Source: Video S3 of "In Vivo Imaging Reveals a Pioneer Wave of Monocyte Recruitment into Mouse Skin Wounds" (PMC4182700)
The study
The authors make a 4-mm full-thickness punch wound in the scalp of anaesthetised mice and use intravital two-photon microscopy to follow monocytes and neutrophils in the wound bed over the first hours after injury.

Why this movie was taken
It is part of the time-lapse series on cell motility in the deep skin layer at successive times after wounding; this one is from about 30 min after injury. The mouse is MacBlue×Cx3cr1gfp/+, with no mutation in the receptor CCR2. Cyan is ECFP, driven by Csf1r regulatory sequences and bright in monocytes (a small proportion of blood neutrophils express it weakly). Blue is second harmonic generation, a label-free signal from bone and collagen matrix. The strain also carries GFP in Cx3cr1-expressing cells, but the caption lists no separate GFP colour. Single panel; 24 frames about 30 s apart; the printed clock runs from 0:00:00 to 0:11:30 and counts from the start of the movie, not from injury. The methods give stacks of five planes 3 µm apart. Scale bar 100 µm.

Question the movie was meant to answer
How do the ECFP+ cells in the deep skin layer behave at this time after wounding, and do they change position or shape?

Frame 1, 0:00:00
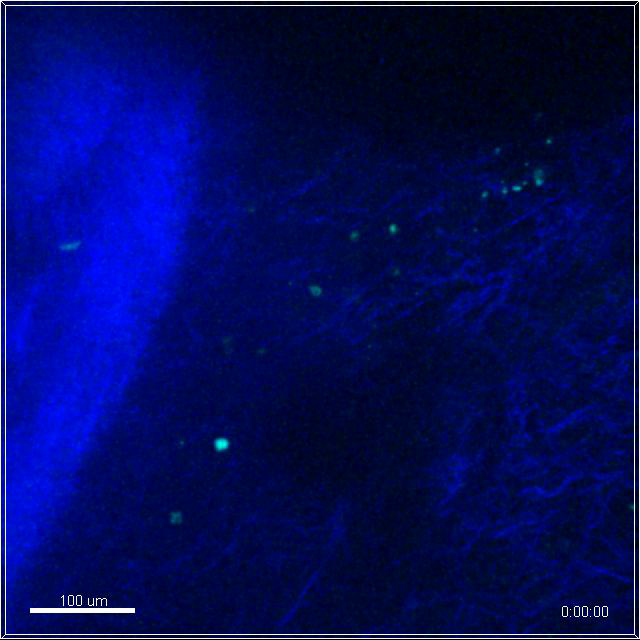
About 30 minutes after the punch, the deep wound bed holds only a sparse set of Csf1r-ECFP+ cells, probably mostly monocytes, although a few weakly expressing neutrophils could be among them. The matrix frames them by its second harmonic signal: a broad, dense band that is probably skull bone, and beside it a loose mesh of wavy collagen fibres.

Monocytes are made in the bone marrow and circulate in blood. In other injuries, damage signals activate the vessel wall, and monocytes slow, adhere, cross the endothelium and crawl through the matrix, partly under CCR2 control. CCR2 is intact here, so the movie can test whether cells at this early stage already crawl, flow past or stay put.

Most of the cells now lie apart from one another, and several are compact and rounded, about 10–13 µm across, with no obvious protrusions. One over the dense band is elongated. Near the upper limit of the collagen mesh, a loose row of smaller ECFP+ spots, many under 10 µm, could be cells cut by the thin stack, cell fragments, or cells lined up along a vessel. Vessels are unlabelled, so I cannot tell which cells are still in blood. Rounded shape hints at little crawling, but one frame cannot show motility.

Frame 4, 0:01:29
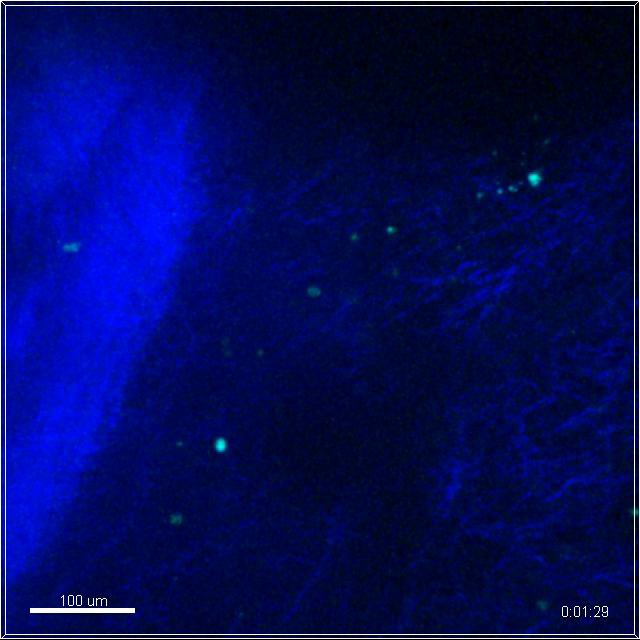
The ECFP+ cells are mostly holding their positions at this early stage rather than crawling. Over about 90 s the brightest rounded cell, its dimmer neighbours and the elongated cell over the dense band stay within a few micrometres of where they began. The small spots near the upper edge of the collagen mesh keep their arrangement and shift together by about 5 µm, which fits tissue movement better than separate migration. Persistence through several frames also argues against free flow in blood; these cells are probably lodged in matrix or adherent in a vessel.

At one end of that row, a faint two-part signal brightens steadily into one compact cell. It may be rounding up or moving up or down into the imaged slice, but different collagen fibres also come into view, so a depth shift could explain it, and likewise the faint cell newly visible deep in the mesh. The elongated cell shortens from about 20 to 15–17 µm without travelling, perhaps a small cytoskeletal adjustment.

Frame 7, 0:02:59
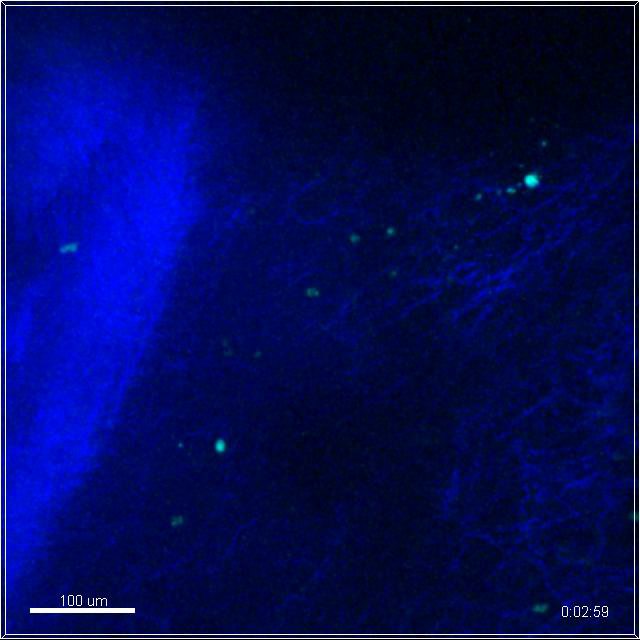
The ECFP+ cells remain in place, with no sign of directed crawling yet. Over these 90 s the bright rounded cell near the dense band, the dimmer cells near it and the two small spots in the mesh each shift by only about 1–2 µm; the row at the mesh edge shifts by 2–3 µm as a unit, as expected if the tissue carries it. In other inflamed tissues, leukocytes crawling at several µm per minute would have covered roughly 10 µm or more since the start. These cells are therefore probably held by adhesion or trapped in matrix, and either not yet polarised or not responding to a guidance cue.

The two brightest cells trade rank without travelling. The cell near the band loses about a quarter of its signal, while the compact cell at the end of the row turns dimmer and irregular, then returns compact and becomes the brightest cell in view. This dip weakens the idea of steady rounding up. The collagen around the row changes too, so a small depth shift could explain its brightening. The elongated cell lengthens to about 18 µm and shortens slightly, so its earlier shortening is probably fluctuation.

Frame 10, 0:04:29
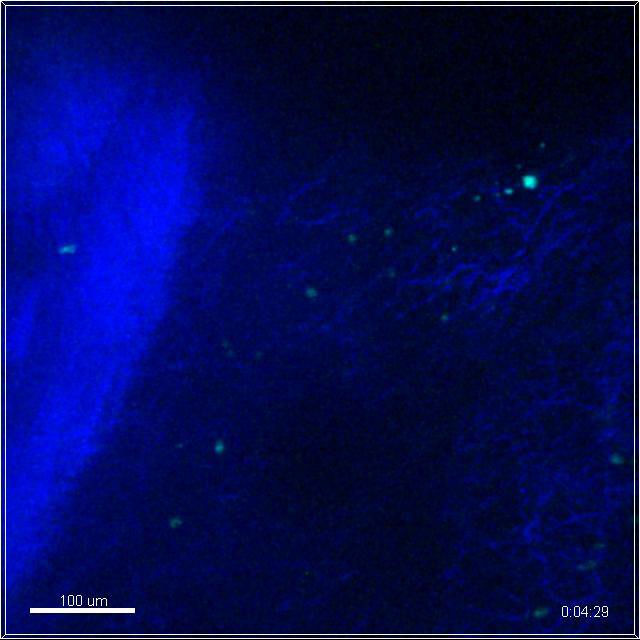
The ECFP+ cells still stay where they are, now for four and a half minutes. Those visible throughout mostly shift by just 1–3 µm. The bright cell at the end of the row and the small spots trailing from it keep their spacing, so tissue drift carries them rather than locomotion. The elongated cell remains about 16 µm long, with no leading edge apparent.

The rounded cell near the dense band, the brightest when recording began, keeps fading where it lies: it drops by over a third within the first 30 s and ends at about half its signal of 90 s ago, less than a third of its starting level. Meanwhile several faint cells emerge in the mesh, one strengthening where a trace was already present. Because the collagen fibres around the mesh cells change, that tissue is probably shifting in depth, perhaps through wound swelling or breathing. The fading cell lies in firmer tissue, so its own vertical movement or loss of fluorescent protein also remains possible. I would not count these as arrivals or departures. Firm adhesion or entrapment without polarised crawling remains the likeliest state.

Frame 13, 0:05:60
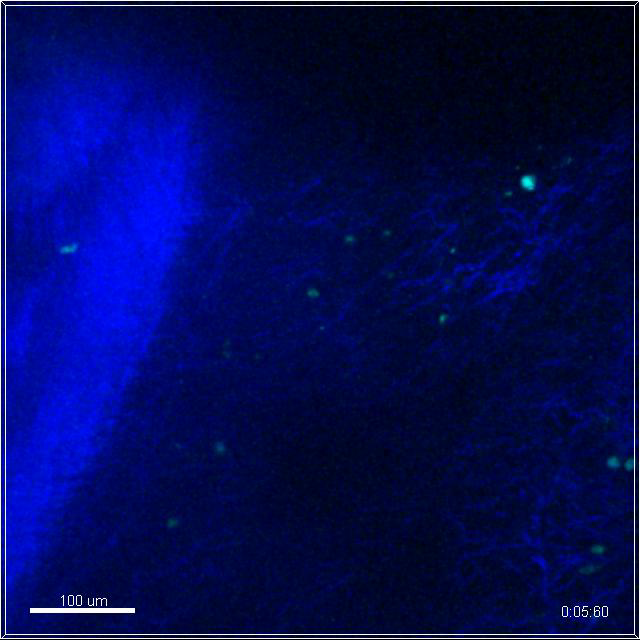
The ECFP+ cells remain anchored, so six minutes of recording have still shown no sustained crawling. The cell at the end of the row, now the brightest, the elongated cell over the dense band and the cells between them each shift only about 1–3 µm. The collagen moves as well, by about 2.5 µm in the far mesh, about 1 µm in the upper mesh and hardly at all in the band, so the wound bed is deforming rather than sliding as one block. None of the trackable cells extends a clear protrusion.

Two cells now lie side by side in the far mesh. The second emerged gradually at the edge of view as its neighbour drifted about 4 µm, so tissue movement could have brought it in; recruitment is not shown. Nearby, one cell brightens while another lower in the mesh fades almost completely, and the outer spots of the row dim or vanish, leaving mainly the one nearest the bright cell. The collagen fibres change too, which favours uneven depth shift over cells leaving. Adhesion or trapping without polarisation still fits best.

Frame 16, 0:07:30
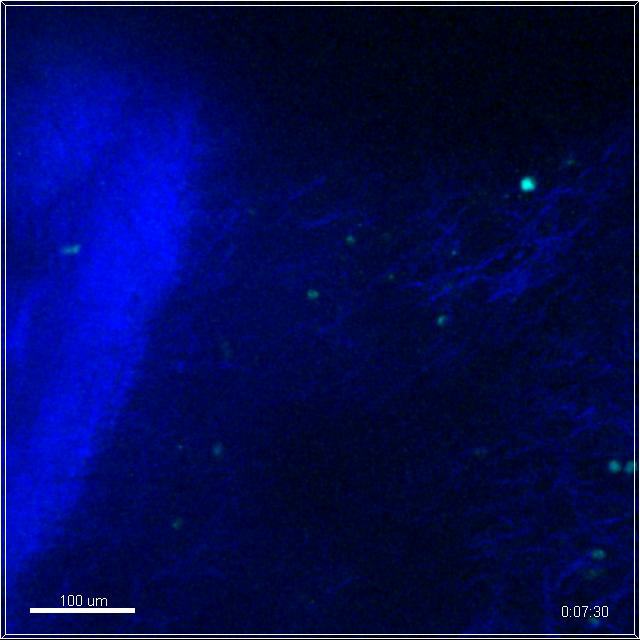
The ECFP+ cells remain anchored at seven and a half minutes, and the largest displacements look like tissue movement rather than crawling. In the far collagen mesh, the paired cells and the two below them all shift about 4–5 µm in the same direction and keep their spacing, and the collagen fibres around them move about 4 µm the same way, while the brightest cell moves only 1–2 µm. Independently migrating cells would be unlikely to match their matrix like this, so the wound bed is probably deforming unevenly, perhaps through swelling or relaxation of the cut tissue.

The brightest cell stays round, and the elongated cell keeps its length at about 16–17 µm, so neither shows polarisation. One mesh cell looks rounder and slightly crescent-shaped, but a different optical section through it could produce that. The last prominent spot of the row, next to the brightest cell, persists for 30 s and is almost gone 30 s later, so the row has now essentially disappeared. The visible fibres change, which fits movement out of the focal depth, though uptake or breakdown of fragments cannot be excluded. A small spot near the dense band merely flickers around its earlier level.

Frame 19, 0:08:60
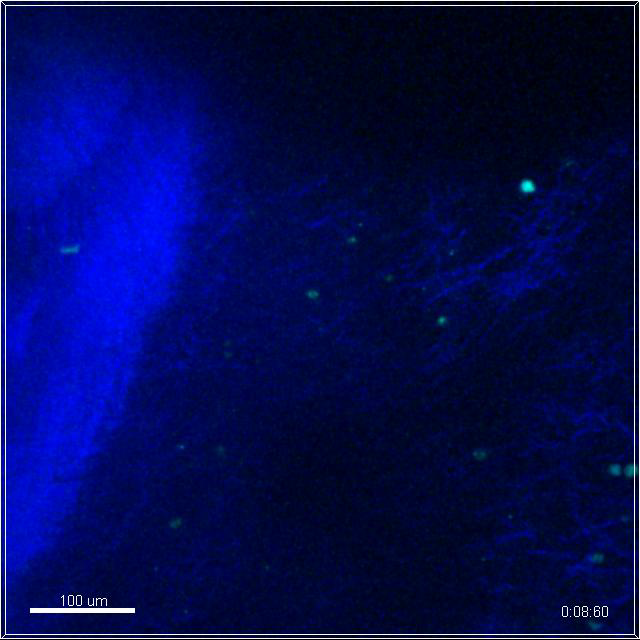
The ECFP+ cells remain anchored through nine minutes, with tissue deformation again accounting for most of the movement. In the far collagen mesh, the paired cells and the cells below them shift together by about 3–5 µm, and the pair keeps its spacing of about 15 µm. The brightest cell moves about 2 µm the same way, while the rounded cells in the middle and the elongated cell over the dense band barely move. This gradient suggests that the loose mesh yields, whereas tissue near the probable bone is held more firmly.

The mesh cell that looked crescent-shaped is compact again, supporting a changing optical section rather than a lasting shape change. The elongated cell still shows no sustained extension. A trace between the middle cells and the pair strengthens into a rounded cell without travelling sideways, while a cell near the band dims in place. Uneven depth shift probably explains both, although vertical movement by the cells themselves remains possible.

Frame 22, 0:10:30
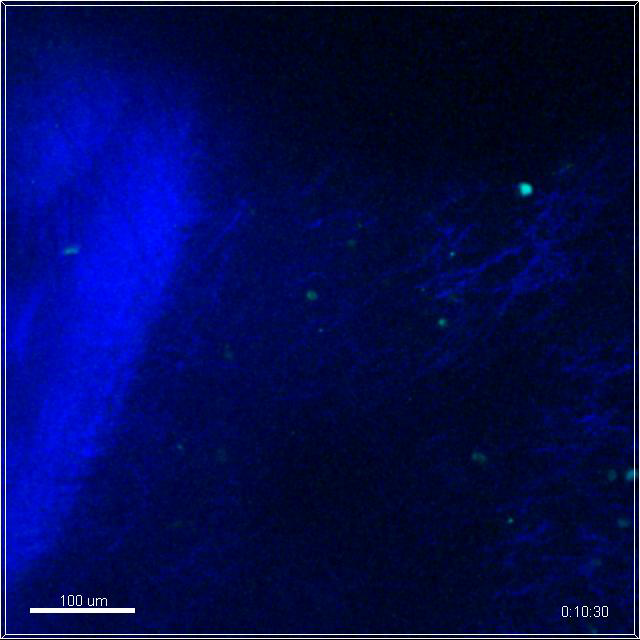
The ECFP+ cells remain anchored at ten and a half minutes, and the wound bed keeps deforming around them. All the trackable cells shift in nearly the same direction, away from the upper edge of the collagen mesh: about 4–5 µm for the far pair, 3 µm for the brightest cell, and only 1–2 µm for the middle cells and the elongated cell over the dense band. This repeats the earlier gradient, supporting a yielding mesh and firmer tissue near the probable bone.

One member of the pair dims and appears a few micrometres farther from its neighbour, but its blurred outline and the neighbour's position at the edge of view make separation uncertain. The rounded cell near the lower dense band fades almost completely over 90 s without travelling, and a mesh cell below the pair also fades, while a small spot and another cell between them brighten. Such opposite changes among neighbours fit uneven depth shift, though vertical movement by individual cells remains possible. The brightest cell stays round, with no protrusion.

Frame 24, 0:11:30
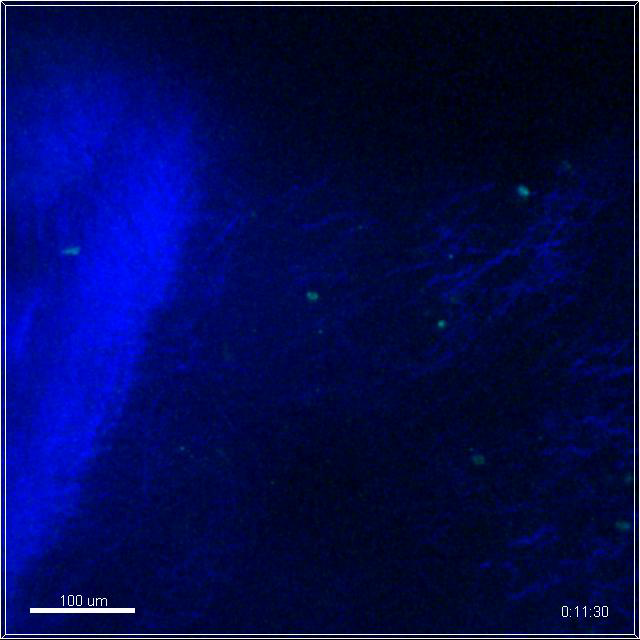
The ECFP+ cells end the recording still anchored, so eleven and a half minutes have shown no sustained crawling in this deep layer. The brightest cell, the mesh cells below it and the rounded cell lower in the mesh again shift together by about 2–3 µm, while the middle cell and the elongated cell barely move, repeating the gradient of a yielding mesh beside firmer tissue.

The brightest cell holds its signal for 30 s, then dims sharply and looks slightly oval. Over the minute, one member of the far pair disappears and the other fades to about a third, while the cell just below them stays clear. A faint middle cell and a small mesh spot fade almost to nothing as the collagen in view changes. Depth shift therefore explains these losses better than departure or death, and leaves the pair's apparent separation unresolved. The elongated cell becomes slightly wedge-shaped, within its earlier fluctuation.

At this stage these probable monocytes are most likely adherent or trapped and unpolarised, though slow migration or movement in depth cannot be excluded.

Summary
About 30 minutes after wounding, the deep wound bed holds few Csf1r-ECFP+ cells, probably mostly monocytes. Monocytes circulate in blood and, in other injuries, adhere to activated vessels, cross the endothelium and crawl through matrix, partly under CCR2 control. Here most cells are compact and stay put from 0:00:00 to 0:11:30. A central cell and the elongated cell over the dense, probably bony band each move only about 5–6 µm in total.

The collagen mesh shifts more, and carries its cells. The far mesh slides steadily by about 25 µm in all, the upper mesh by about 11 µm and the dense band by only about 4 µm. By 0:02:59 a faint two-part signal at the end of a row of spots has become a bright compact cell, which then moves about 13 µm by 0:11:30, in step with the collagen beside it. The far mesh cells also move with their fibres. The cell that is brightest at the start, near the band, fades in place through the recording until almost nothing is left. Others appear or fade as different collagen comes into view, so depth shift probably explains most changes. The cells are most likely adherent or trapped, and unpolarised.

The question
The movie answers the question largely for movement within the imaged plane. At this stage the ECFP+ cells show little movement of their own: comparing 0:00:00, 0:05:60 and 0:11:30, the central and elongated cells keep their places, and mesh cells follow the drift of their matrix to within a few micrometres. The study's Video S4, at 210 min and the same frame interval, shows far more cells and long crawling tracks; about a third of three-minute displacements there exceed 10 µm, against almost none here, so crawling of that kind would have been seen. Slow crawling on top of tissue drift cannot be excluded. Shapes mostly stay rounded; small changes, such as the brightest cell turning slightly oval at 0:11:30, have no sustained protrusion behind them. The thin stack cannot separate vertical migration from tissue shift. Without a vessel label, intravascular and extravascular cells look alike. One movie cannot show CCR2 dependence.

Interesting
1. Tiny ECFP+ spots line up beside the row's end cell at 0:00:00. The outer ones fade mainly after 0:04:29, and the one nearest the cell goes last, by 0:06:60. They could be fragments of damaged cells, parts of cells in a vessel, or material being engulfed; depth shift may explain their loss. Confidence is low. Deeper stacks with vessel and cell-death dyes would test this.

2. The mesh moves more than tissue near the dense band, and its second harmonic signal falls by about a third in the far mesh but only about 5% in the band. The loose matrix may be yielding, sideways and in depth, through swelling or relaxation while bone holds nearby tissue. Confidence is high for the gradient, low for its cause. Tracking second harmonic landmarks in three dimensions, with a dextran leakage tracer, would test this.

3. The elongated cell over the band stays elongated and in place while most others are rounded. It could be a monocyte confined in a small vessel or bone channel, or a resident cell, although this reporter is absent from osteoclasts and most adult tissue macrophages [PMC4138162]. Confidence is high for its shape, low for its identity. Vessel dye, Ly6C and macrophage staining, and separated GFP imaging would help.

